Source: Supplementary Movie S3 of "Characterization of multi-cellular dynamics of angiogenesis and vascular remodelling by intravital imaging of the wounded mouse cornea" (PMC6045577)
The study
The authors place three surgical sutures in the cornea of mice, which makes blood vessels grow into this normally vessel-free tissue, and film the growing and remodelling vessels in living, anaesthetised animals.

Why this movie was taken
It is part of a test of how the new vessels handle a circulating tracer when the growth factor VEGFA is put on the eye. A wild-type mouse, 8 days after suturing, had Tritc-dextran (500 kD, a fluorescent tracer) injected into the tail vein; 300 ng VEGFA was then applied directly to the cornea. The single grey panel shows tracer fluorescence (brighter means more signal); cells are not labelled. Wide-field epifluorescence through a 25x objective; the methods state z-stacks every 2 min, with in-focus images selected for the movie, so the focal plane may vary between frames. The printed clock runs from 6 to 40 min, apparently counted from VEGFA application, though this is not stated for the movie. Scale bar 50 µm.

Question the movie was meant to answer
How is the tracer distributed inside and outside the vessels over time after VEGFA, and does this differ between places?

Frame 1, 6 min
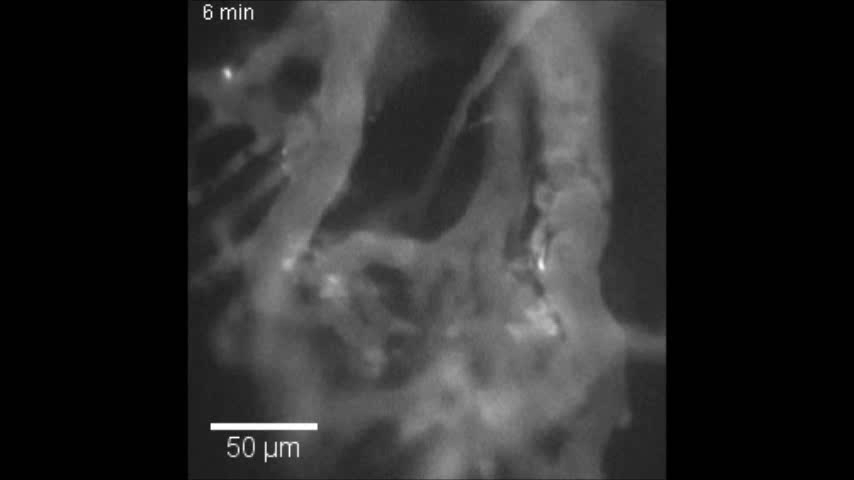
The cornea is normally kept free of vessels, but eight days after suturing it carries a young vascular network, here filled with circulating dextran. Two wide trunks, roughly 20-30 µm across, are joined by an irregular plexus, and a branch only a few micrometres wide tapers away from the right-hand trunk. This mixture of calibres suggests a bed still being remodelled.

Endothelial cells line these tubes, and their VE-cadherin junctions normally hold back a molecule as large as 500 kD dextran, so the tracer marks plasma. In other vascular beds, VEGFA acting through VEGFR2 loosens these junctions within minutes. The experiment asks whether, and where, that lets tracer escape.

At 6 min the barrier is holding along much of the network: the stroma between the trunks and outside the right-hand trunk is dark, with sharp vessel edges. The plexus is less clear. Patches brighter than the vessel lumens sit within it and along the inner wall of the right-hand trunk. They may be tracer pooled outside leaky junctions, or tracer taken up by macrophages or endothelium; overlapping vessels out of focus could explain the diffuse haze lower down. Without a frame from before VEGFA, these patches cannot yet be attributed to it, since young vessels often leak anyway.

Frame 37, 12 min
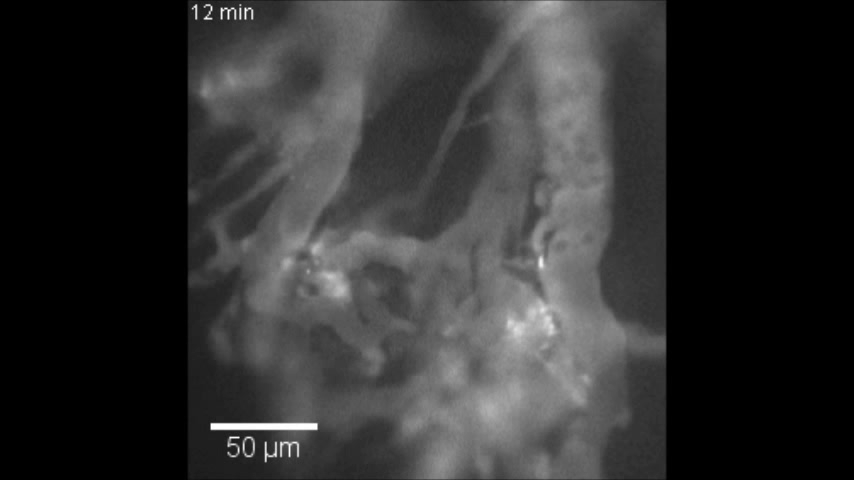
Tracer is accumulating at a few sites in the plexus while the trunks still largely retain it, which suggests focal rather than uniform leakage. The patch beside the left trunk enlarges by 8 min, outlining small dark, rounded gaps, probably cells or matrix that exclude dextran, and the patch on the inner side of the right trunk becomes grainier and broader. This fits plasma escaping through locally opened junctions, though the grains could also be tracer taken up by macrophages or endothelium. A new streak about 30 µm long lies below the right-hand patch from 10 min, but the lower plexus sharpens at the same moment, so focus may have revealed it.

The first hint of tracer entering the matrix is a slight greying of the stroma between the trunks. It is strongest just above the plexus, rising from about half to three-fifths of lumen brightness.

The right trunk's outer border stays sharp against dark stroma. Dark spots about 5 µm wide that change position in its lumen are probably blood cells displacing labelled plasma.

At the upper left, a bright point gives way to a diffuse patch, but neighbouring vessels blur too, so focus may explain it. The timing fits VEGFA, but without a baseline its role remains unproven.

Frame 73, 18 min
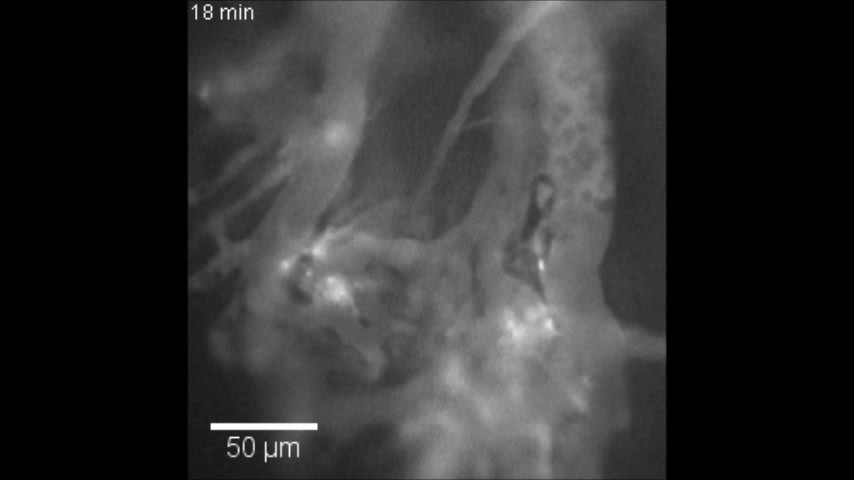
Escaped tracer is now probably spreading through the stroma between the trunks, which brightens from about half to two-thirds of lumen brightness, most along the left trunk's inner border and above the plexus. On the left trunk's other side the stroma hardly changes, so the escape is regional. One likely source lies where the left trunk meets the plexus: bright foci there intensify, and by 16 min fine streaks fan out, the longest about 40 µm and still present at 18 min. Dextran is probably being channelled between collagen lamellae or along cell surfaces, though a faint band already lay here, so a refocused thin vessel could contribute.

A second possible site appears on the left trunk at 14 min as bright points and an arc, then becomes a rounded, diffuse spot. The points sit where faint ones were already visible at 6-8 min, so a pre-existing structure coming into focus is as likely as a new leak. The patch beside the right trunk does not clearly enlarge.

The right trunk's outer border stays sharp. From 14 min its upper lumen shows more crowded dark blood cells; their crisp outlines suggest slow flow, though better focus on this trunk could also reveal more of them.

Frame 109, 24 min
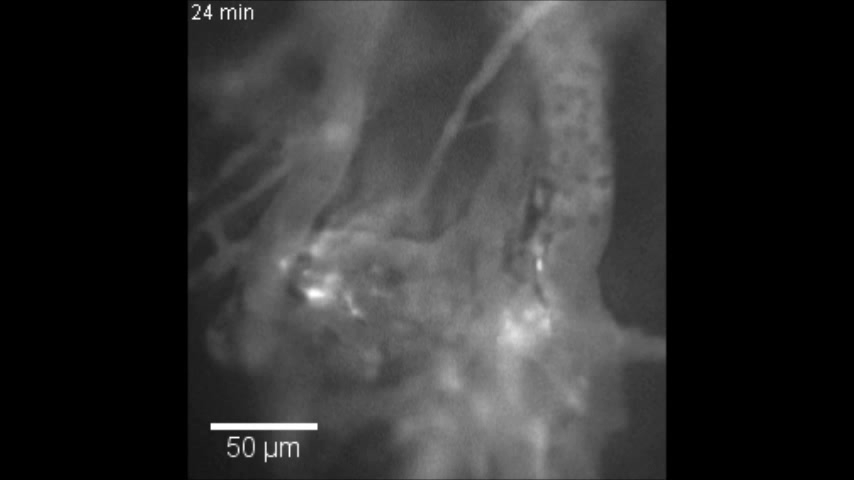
Escaped dextran is now probably diffusing through the stroma above the left leak site rather than staying in discrete tracks. The streaks fanning from it at 18 min blur by 20 min into a cloud containing small dark spots, perhaps cells excluding tracer; by 24 min, haze fills more of the gap toward the thin branch, and the stroma just above the plexus is about as bright as plasma in the lumen. This weakens the refocused-vessel explanation, although focal shifts may exaggerate the change.

Within the plexus, the main bright focus is reshaped: it becomes more intense at its lower edge from 22 min, and a short bright streak stands out below it at 24 min. Continued leakage into tissue clefts could do this, as could uptake by macrophages or endothelium.

The suspected second site on the left trunk dims to a faint spot without spreading, which argues against a sustained leak there. The patch beside the right trunk brightens modestly and a diffuse band becomes more distinct below it, so tracer may be accumulating there too. That trunk's outer border stays sharp. Its dark blood cells rearrange between time points, so they are moving, not trapped.

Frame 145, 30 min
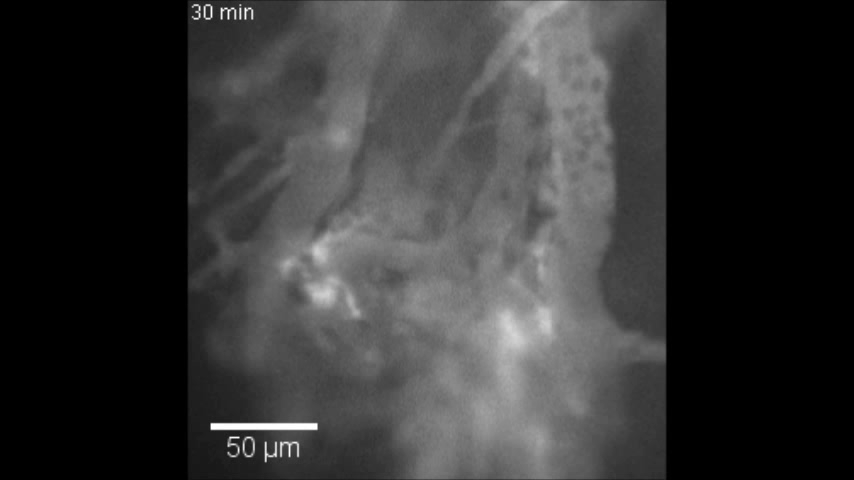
The inner wall of the right trunk may now be starting to leak along more of its length, while its outer border stays sharp. The dark slit beside the inner wall stays clear through 28 min, but at 30 min a bright, uneven rim lines it and partly fills it, and a new patch appears where the thin branch meets the trunk. Locally loosened junctions would explain this, but it rests on one time point. Focus is also moving toward this trunk, whose outer wall sharpens while the left-hand vessels soften, so existing structures may be coming into view.

Tracer keeps entering the stroma between the trunks, which reaches about four-fifths of lumen brightness. Haze thickens above the plexus, hiding the thin branch's lower end and outlining a rounded dark gap about 10 µm wide, perhaps a cell excluding dextran. At the left site the brightest focus dims at 26 min and then partly recovers, whereas the short streak below it keeps its place, which suits tracer held in a cleft or an immobile cell better than a roaming macrophage.

Blood cells keep rearranging in the right trunk, so its contents still move; images two minutes apart cannot show whether flow is brisk, slow or to and fro.

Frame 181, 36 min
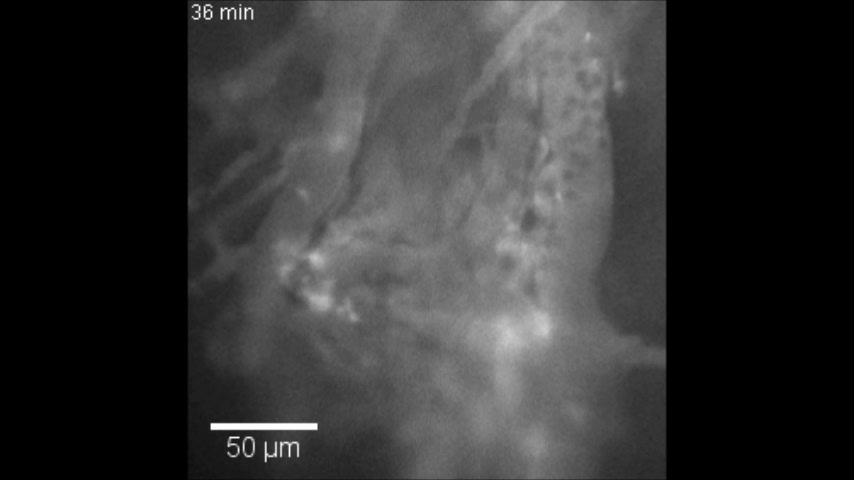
The inner wall of the right trunk is now probably a second sustained leak site. At 32 min bright tracer surrounds the dark slit and a patch extends about 20 µm from it into the plexus; both persist, less intensely, to 36 min. That strengthens the leak suspected at 30 min, though focal shifts may contribute. Escaped dextran now nearly erases the contrast between vessels and matrix: the stroma between the trunks reaches about nine-tenths of lumen brightness, while rounded dark gaps remain, perhaps cells excluding it.

The right trunk's outer wall is no longer so clearly tight. Its border stays sharp, but a faint spot just outside its upper part at 32 min is a distinct bright point by 36 min, and the stroma around it greys by about a fifth while stroma farther along the wall barely changes. This could be a small leak, a perivascular cell that has taken up dextran, or out-of-focus tracer. Other bright points appear in the upper part of this trunk and on the left trunk from 34 min, perhaps labelled cells.

The left site dims after 30 min although its surroundings do not clear, and its short streak breaks into grains from 34 min without leaving its place. Slower supply from the leak, softer focus, tracer redistributing among clefts, or uptake into vesicles by fixed cells could each explain this.

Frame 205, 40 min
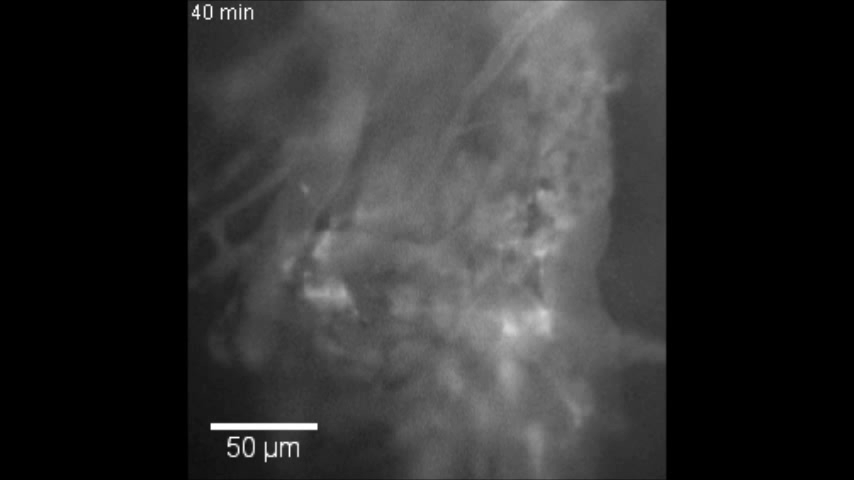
Escaped tracer has now filled the matrix between the trunks: the stroma there is about as bright as the lumens and has levelled off since 36 min, so leakage may have slowed or the signal may have approached balance with plasma. Bright tracer still brackets the dark slit along the right trunk's inner wall, which supports a lasting leak there. The barrier still looks different between places. Stroma beyond that trunk's outer wall has only reached about two-thirds of lumen brightness, and stroma outside the left trunk has stayed dark since about 16 min.

At the left site, the remaining signal is dimmer and forms a straight-edged wedge with a thin tail by 40 min. The tail lies where the short streak lay, which suits tracer lining a fixed tissue cleft, although an immobile labelled cell remains possible and focus affects the outline.

The spot outside the right trunk becomes a short, faint projection within the faint haze, perhaps a perivascular cell, a tiny sprout or a small leak. Patches emerge from the lower plexus glow as the upper trunk blurs, and the streak first seen at 10 min reappears there, so focus has shifted and some of that glow was out-of-focus signal, not new leakage. Without a control, VEGFA's contribution remains unresolved.

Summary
Endothelial junctions normally confine 500 kD dextran to plasma, so tracer outside vessels reports barrier opening or uptake by cells. This young bed of two trunks and a plexus already held bright patches at 6 min, while the stroma between the trunks was dark, at about 0.4 of lumen brightness.

From 8 to 18 min, tracer built up where the left trunk meets the plexus, fine streaks entered the neighbouring stroma by 16 min, and the stroma between the trunks began to brighten broadly. The streaks blurred into haze from 20 to 24 min, probably as escaped dextran spread through the matrix. From 30 to 32 min, tracer appeared along more of the right trunk's inner wall, suggesting a second lasting leak, while the left site dimmed. By 36 to 40 min the inter-trunk stroma was nearly as bright as the lumens and had stopped rising. The right trunk's outer border stayed largely sharp, but the stroma beyond it had also greyed.

Dark, probably blood-borne, cells kept rearranging in that trunk, so its contents still moved. Known VEGFR2 signalling loosens VE-cadherin junctions [PMC4814575], and in ear skin VEGFA causes leakage within minutes [PMC6048163], but the movie shows neither receptor nor junctions.

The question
The movie answers partly. Tracer stays mainly in vessels at 6 min, with some patches of uncertain location, then accumulates outside unevenly. Relative to the lumen, inter-trunk stroma rises steadily from about 0.4 at 6 min to 0.5 at 12, 0.65 at 18, 0.8 at 30 and almost 1 at 40 min. Stroma beyond the right trunk rises later and less, to about 0.7, and stroma outside the left trunk stops at about 0.5 by 16 min. Leakage, or clearance, therefore probably differs even between two sides of one vessel.

These are brightness ratios, not concentrations: focus moves toward the right trunk during the movie, wide-field blur mixes depths, and some patches may be intracellular. VEGFA-induced leak points in ear skin close within about 6-12 min [PMC6048163], whereas here stromal tracer rises for about 30 min. Lasting leakage from immature vessels is one explanation; slow spread from early leaks or delayed delivery of VEGFA through the cornea are others. Without a pre-VEGFA frame or vehicle control, the movie cannot show that VEGFA caused the escape.

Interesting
1. The right trunk appears to leak mainly on its plexus side (36, 40 min). The grey beyond its outer wall is nearly even with distance instead of fading from the wall, apart from a faint haze around one bright spot near its upper part, so much of it may come from another depth. Junction maturity, mural coverage or local VEGFA could differ, or small plexus vessels may be the source. Moderate confidence; test with confocal imaging of tracer, VE-cadherin and pericytes.

2. Dark cells look crowded in the right trunk's upper lumen from 14 min and are much scarcer in its lower part. Slowed flow, as VEGFA causes in skin [PMC6048163], adhering leukocytes, streaming of cell-poor plasma, or a change in depth could explain this. Low confidence in the cause, since focus affects their visibility; test with labelled red cells and leukocytes and fast line scans, with and without VEGFA.

3. A darker band about 5 µm wide separates haze from the left trunk's inner border from 18 min onward, and a similar line follows the plexus's upper edge at 24 and 40 min. The band itself brightens over time, so it limits dextran without fully excluding it. A mural-cell or matrix sleeve could do this, and tracer may then reach the stroma from elsewhere. Low to moderate confidence; test with an NG2 reporter, collagen IV staining and three-dimensional imaging.

